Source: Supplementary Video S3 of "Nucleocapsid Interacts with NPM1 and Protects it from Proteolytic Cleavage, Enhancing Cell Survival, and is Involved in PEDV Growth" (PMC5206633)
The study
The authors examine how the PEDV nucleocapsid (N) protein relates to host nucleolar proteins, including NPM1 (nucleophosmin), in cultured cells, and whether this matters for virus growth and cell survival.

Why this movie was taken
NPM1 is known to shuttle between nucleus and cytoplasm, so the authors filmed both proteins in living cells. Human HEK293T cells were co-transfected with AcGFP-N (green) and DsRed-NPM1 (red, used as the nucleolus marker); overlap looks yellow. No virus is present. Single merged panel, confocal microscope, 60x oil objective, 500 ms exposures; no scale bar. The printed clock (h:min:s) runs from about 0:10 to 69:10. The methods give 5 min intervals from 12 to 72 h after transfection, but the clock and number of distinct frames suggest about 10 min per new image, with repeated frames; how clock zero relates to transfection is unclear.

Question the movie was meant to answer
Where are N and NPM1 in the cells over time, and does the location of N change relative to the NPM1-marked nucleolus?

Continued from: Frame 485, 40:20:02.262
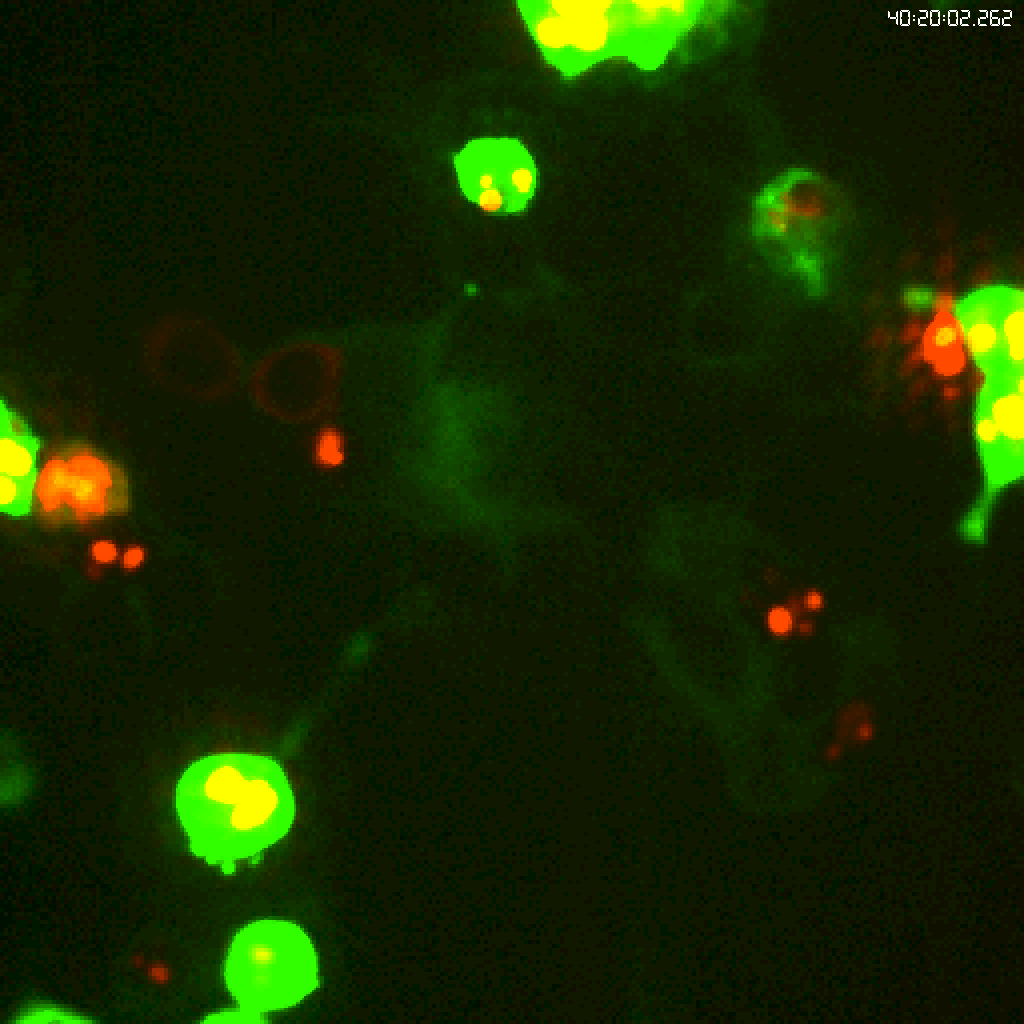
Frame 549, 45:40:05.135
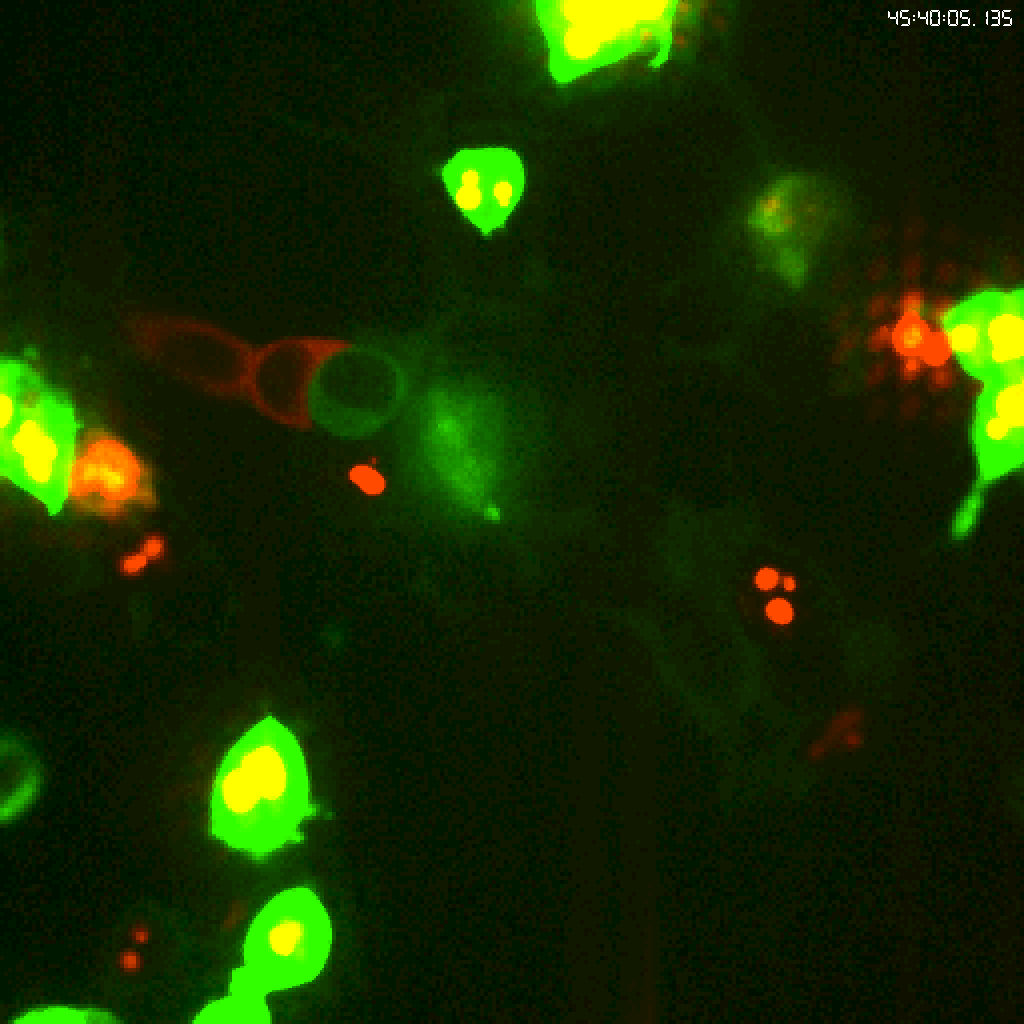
The cells now becoming visible still keep N outside the nucleus. A new N-ringed cell emerges around 44:00 beside the two faint rings, and another at the edge shows the same N-poor centre, neither with visible NPM1.

The rings themselves strengthen and, by 45:40, become label filling elongated cell bodies around dark, nucleus-sized interiors. They are therefore not defocused nucleoli, as I suggested. DsRed-NPM1 may be held in the cytoplasm there, or a DsRed fragment lacking NPM1's nuclear targeting may accumulate; the movie cannot tell.

The lower cell loses its thin process by 43:00, leaving an N-positive remnant that fades, then becomes pointed. Below it, the yellow body enlarges and brightens as the cell elongates, consistent with growing nucleolar NPM1, though saturated N prevents judging N entry.

The rimmed cell briefly shows a yellow spot around 44:00–44:40, then turns diffuse; focal drift or declining health could explain this. Elsewhere NPM1 bodies regroup without visible N, through nuclear rotation or nucleolar fusion.

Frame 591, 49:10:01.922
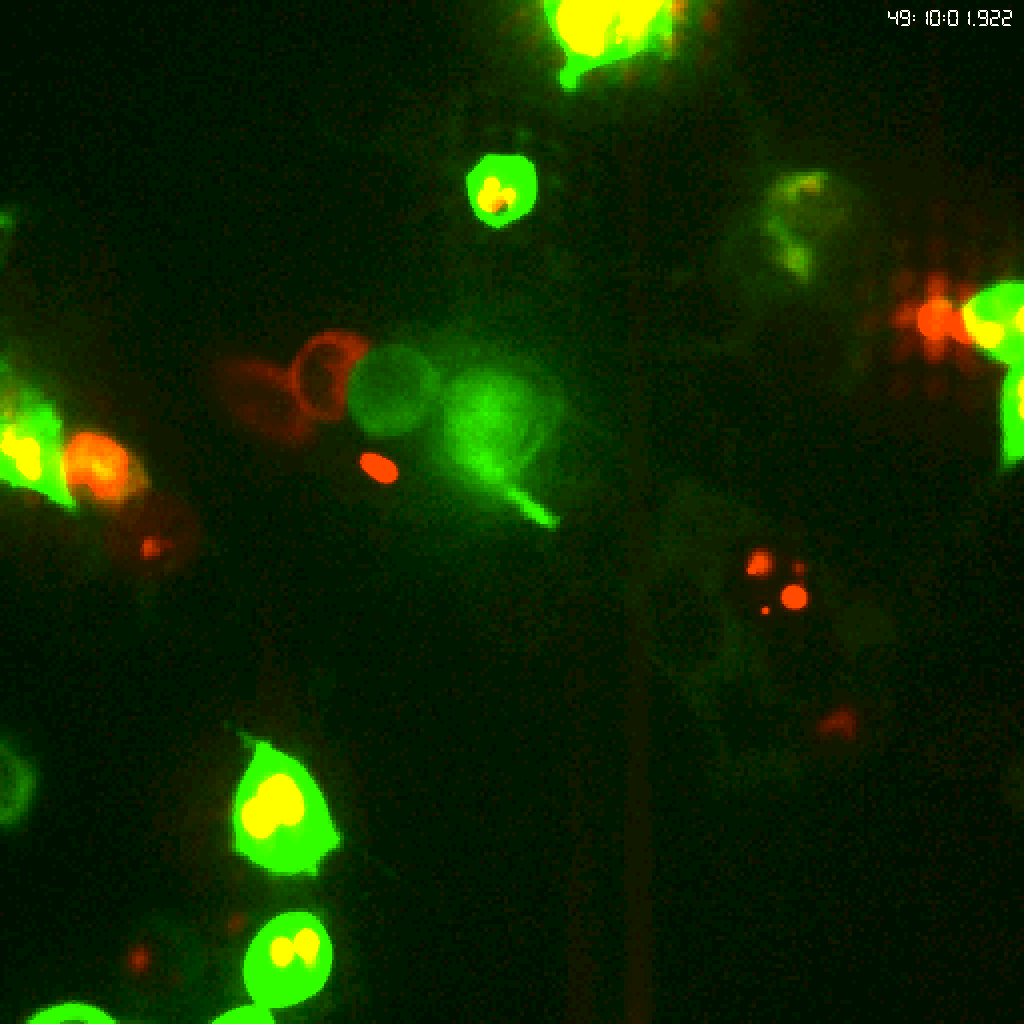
The clearest change is in the small NPM1-expressing cell beside the side cell: its NPM1 spreads out of compact nucleolar bodies. Two bodies remain at 47:20, but by 48:00 one lies in a faint, rounded haze, and by 49:10 it is smaller and dimmer. NPM1 may be entering the nucleoplasm under nucleolar stress, or the cell may be starting mitosis. The remnant lasting over an hour and the absence of daughters leave this open, and a focal shift could contribute. No N is visible there, so N need not be the cause.

In the N-ringed cell beside the NPM1-channel rings, the dark nucleus fills gradually, especially after 48:00. N could be entering, but overlying cytoplasm would look the same. Its diffuse N-positive neighbour extends a straight process.

The once-tethered cell rounds yet regains orange NPM1 beside a small N-poor patch, again supporting stacking. In the rimmed cell, the yellow spot sits at the margin of a darker centre, making an aggregate more plausible than a nucleolus. Below the lower cell, one yellow body resolves into two, by nuclear rotation or nucleolar separation.

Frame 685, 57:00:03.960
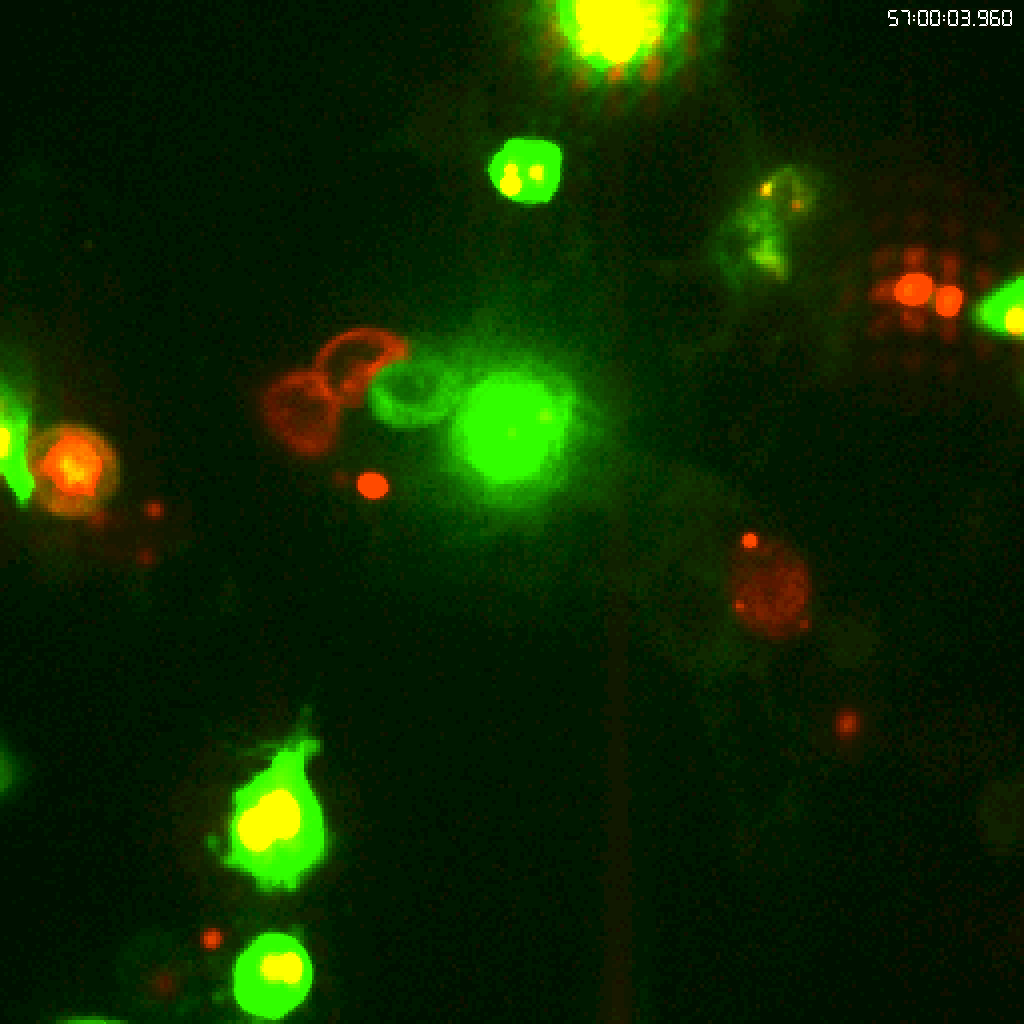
NPM1 leaves compact nucleolar bodies in the N-negative cell that had several of them. By 50:30 a rounded haze holds one remaining body, and by 51:40 the label is diffuse. A small body returns at 53:00 and is lost again, the haze elongates, and by 57:00 small bodies stud its edge. Mitotic disassembly could start this, but more than six hours without daughters favours nucleolar stress or mitotic arrest. No N is visible, so N need not be the cause.

The small NPM1 cell beside the side cell instead regains compact bodies by 53:00, so its earlier spreading was reversible; whether it divided is unclear.

The N-ringed cell's nucleus becomes N-poor again at 50:30 and stays so, weakening the case for lasting N entry. Its neighbour accumulates N to saturation, withdraws its process and rounds. In the once-tethered cell, the N-poor patch disappears after 54:20, probably hidden by cytoplasm. The rimmed cell turns ragged after a faint N ring appears beside it, perhaps a bleb or another cell.

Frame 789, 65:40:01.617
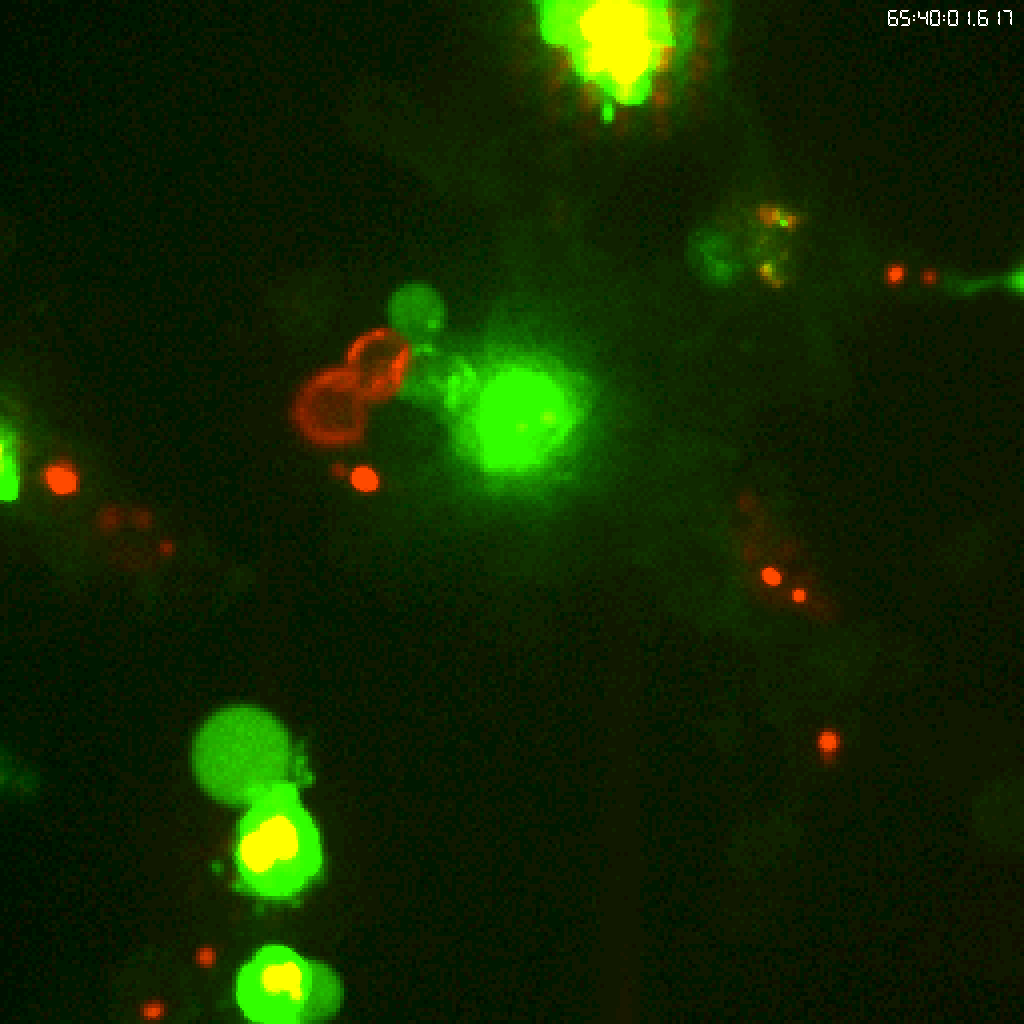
Several transfected cells are now failing. From about 59:00 the lower cell inflates a smooth blister evenly filled with dim N. It reaches about the cell body's width by 63:10 and then holds its size, unlike the earlier quickly retracting protrusions. Membrane lifting off a weakened cortex under internal pressure would explain this, and the retained N suggests no gross rupture. NPM1 stays in the nucleolar body. The cell below forms a smaller blister from about 63:00.

The NPM1-rich cell with the nucleolar N core appears to rupture. Now a smooth sphere filled with diffuse N and NPM1, it loses its diffuse NPM1 abruptly between 60:50 and 61:00, and diffuse N falls to background by 61:10. The N core then fades out by 63:20 while a shrinking NPM1 body remains. Loss of both diffuse proteins together favours leakage over regulated N export.

The N-ringed cell loses its clear nucleus by 59:20 and breaks into patches, with an N-filled sphere emerging from about 63:10. The once-tethered cell blebs, splits into separate N and NPM1 fragments at 63:00–63:40 and is nearly gone by 65:00, as in apoptotic-like fragmentation or lysis. Beside the ragged rimmed cell, the faint N ring becomes a filled sphere, favouring a bleb.

The N-negative cell with dispersed NPM1 regains compact bodies from about 58:00 without visible daughters, so reversible nucleolar stress now fits better than lasting mitotic arrest. Expression load, phototoxicity or N itself could cause the deaths; without controls, the movie cannot say.

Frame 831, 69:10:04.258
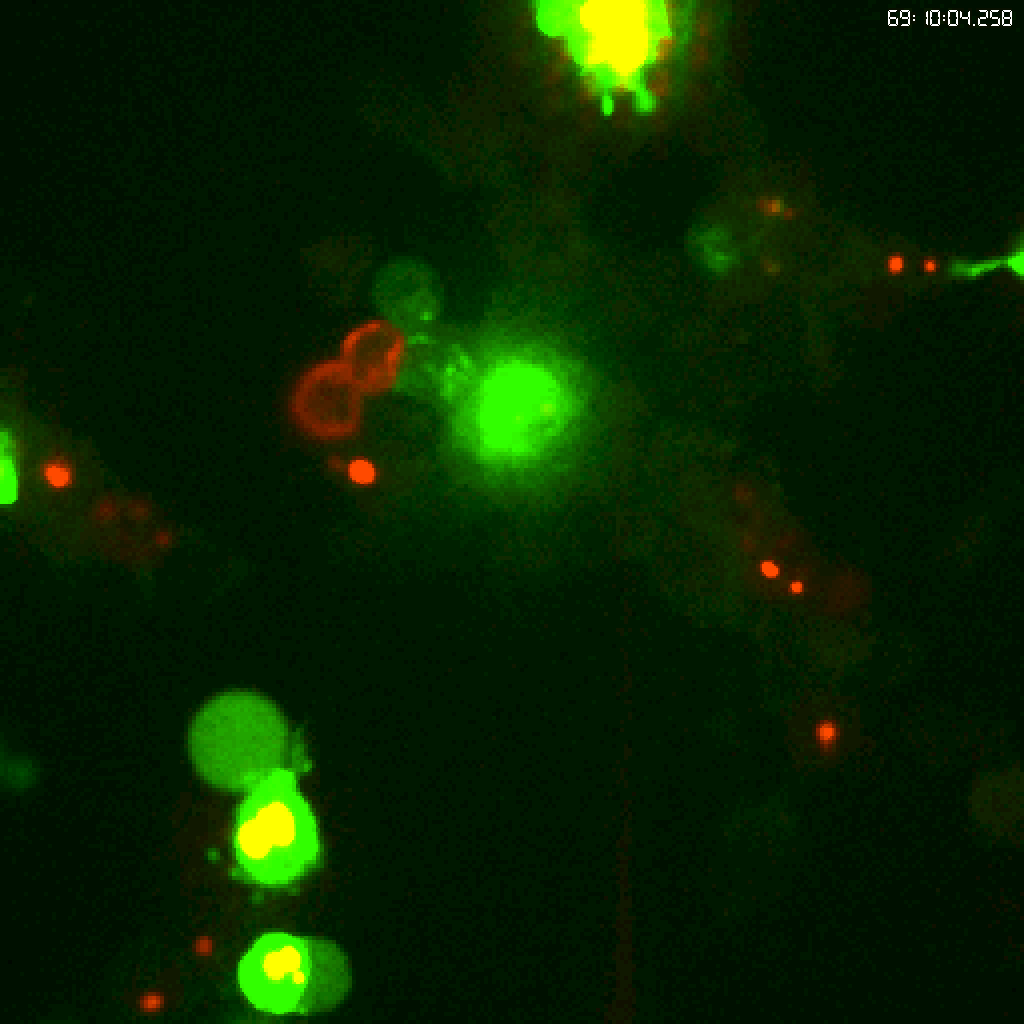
The lower cell's blister holds steady, so its membrane still retains soluble N. Its size barely changes and its brightness falls only slightly over three and a half hours, which fits weakened attachment of membrane to cortex without rupture. The cell below differs: its blister widens by about a fifth and dims by about a quarter, consistent with incoming water diluting N. The N-filled sphere beside the NPM1-channel rings dims by a similar amount with little change in size, which fits slow leakage better. Bleaching alone should have dimmed all three alike. NPM1 stays in compact nucleolar bodies in both blistered cells and does not visibly enter their blisters. The ragged cell's mixed specks fade steadily, suggesting breakdown or focal drift. The shrunken NPM1 body left by the ruptured NPM1-rich cell keeps fading in size without N.

N-negative cells keep discrete NPM1 bodies, and a faint NPM1-channel patch appears beside one by 68:40, its identity unclear.

Over the movie, N stays mainly cytoplasmic and NPM1 nucleolar wherever nuclei are clear. The best evidence for N in a nucleolus is the NPM1-rich cell, where N entered from about 27:30, stayed for more than thirty hours and vanished only as the cell failed. In rounded, N-rich cells, saturation and overlap still prevent proof.

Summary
The HEK293T cells make two proteins that mostly keep to different compartments. N, the viral RNA-packaging protein, fills the cytoplasm. NPM1, an oligomer-forming shuttling protein, concentrates in nucleoli. N brightens within three hours, while nucleolar NPM1 first shows clearly near 4:40, consistent with slow DsRed maturation. New cells keep starting expression for most of the movie. Where nuclei are clear, NPM1 bodies usually sit in an N-poor nucleus ringed by cytoplasmic N (25:30). As N rises, many cells round up and the N-poor nucleus disappears from view; it reappears in some, which favours overlying cytoplasm over lasting N entry. One NPM1-rich cell is different: N fills its nucleus from about 27:30, concentrates in its nucleolus and stays there until the cell fails near 61:00. One cell making only visible NPM1 divides around 17:50–19:20, its NPM1 dispersing, lying in two bars at 18:10 and then regathering. From about 59:00, two N-rich cells inflate N-filled blisters, while others fragment or vanish. NPM1 remains nucleolar in the blistered cells. Expression load, phototoxicity or N itself could cause this decline; the movie has no controls to separate them.

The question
The movie answers this in part. Bulk N is cytoplasmic and NPM1 nucleolar, best seen at 25:30 in the ringed cells near the upper edge. In the rimmed cell, and in the lower cell before its nucleus is obscured, N over the NPM1 body is about equal to or below the nucleoplasm, so overlap there is not enrichment. The once-tethered cell shows a modest, brief excess around 23:30–23:50. The clearest change of place is in the NPM1-rich cell beside the side cell. Its N ring gives way to nuclear N at 27:30–28:10, and a nucleolar core saturates by 28:40, then stays about twice the nucleoplasm's level or more until about 60:50. NPM1 bodies were bright there seven hours earlier, so NPM1 alone did not bring N in. The core's fading at 61:00–63:20 accompanies loss of diffuse N and NPM1, so it looks like leakage from a dying cell, not export. This is one cell, with NPM1 saturated. Rounded N-rich cells at 40:20 and 69:10 stay ambiguous because N is saturated. N spots in the dim disc (8:30–16:00 and 20:20–28:30) lack visible DsRed-NPM1, so they may be nucleoli or aggregates. Exchange faster than the sampling could be missed.

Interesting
First, N entry into the NPM1-rich cell's nucleolus occupies only a core of the NPM1 body. I am fairly confident that N is enriched there, since nuclear N rises without diffuse NPM1 rising, but less sure whether import or a weakened nuclear barrier let it in. Separate unsaturated channels, z-stacks, a nuclear-envelope marker, an AcGFP-alone control and an inner-nucleolar marker such as fibrillarin would test this.

Second, two cells carry NPM1-channel label around dark, nucleus-sized interiors from about 39:40 to the end. This could be DsRed-NPM1 held in the cytoplasm, a fragment lacking nuclear targeting, or surface label. I am confident of the pattern but not of its cause. A DNA stain, a membrane marker and NPM1 immunoblotting could separate these.

Third, one cell without visible N disperses its NPM1 around 50:00–57:00, then regains compact bodies from about 58:00. Reversible nucleolar stress, in which NPM1 is known to move to the nucleoplasm (PMC11312075), seems likelier than mitosis (low to moderate confidence), since the true division here took under two hours and left two daughters. Focal drift may contribute. A chromosome marker, z-stacks and a nascent rRNA assay would distinguish these.

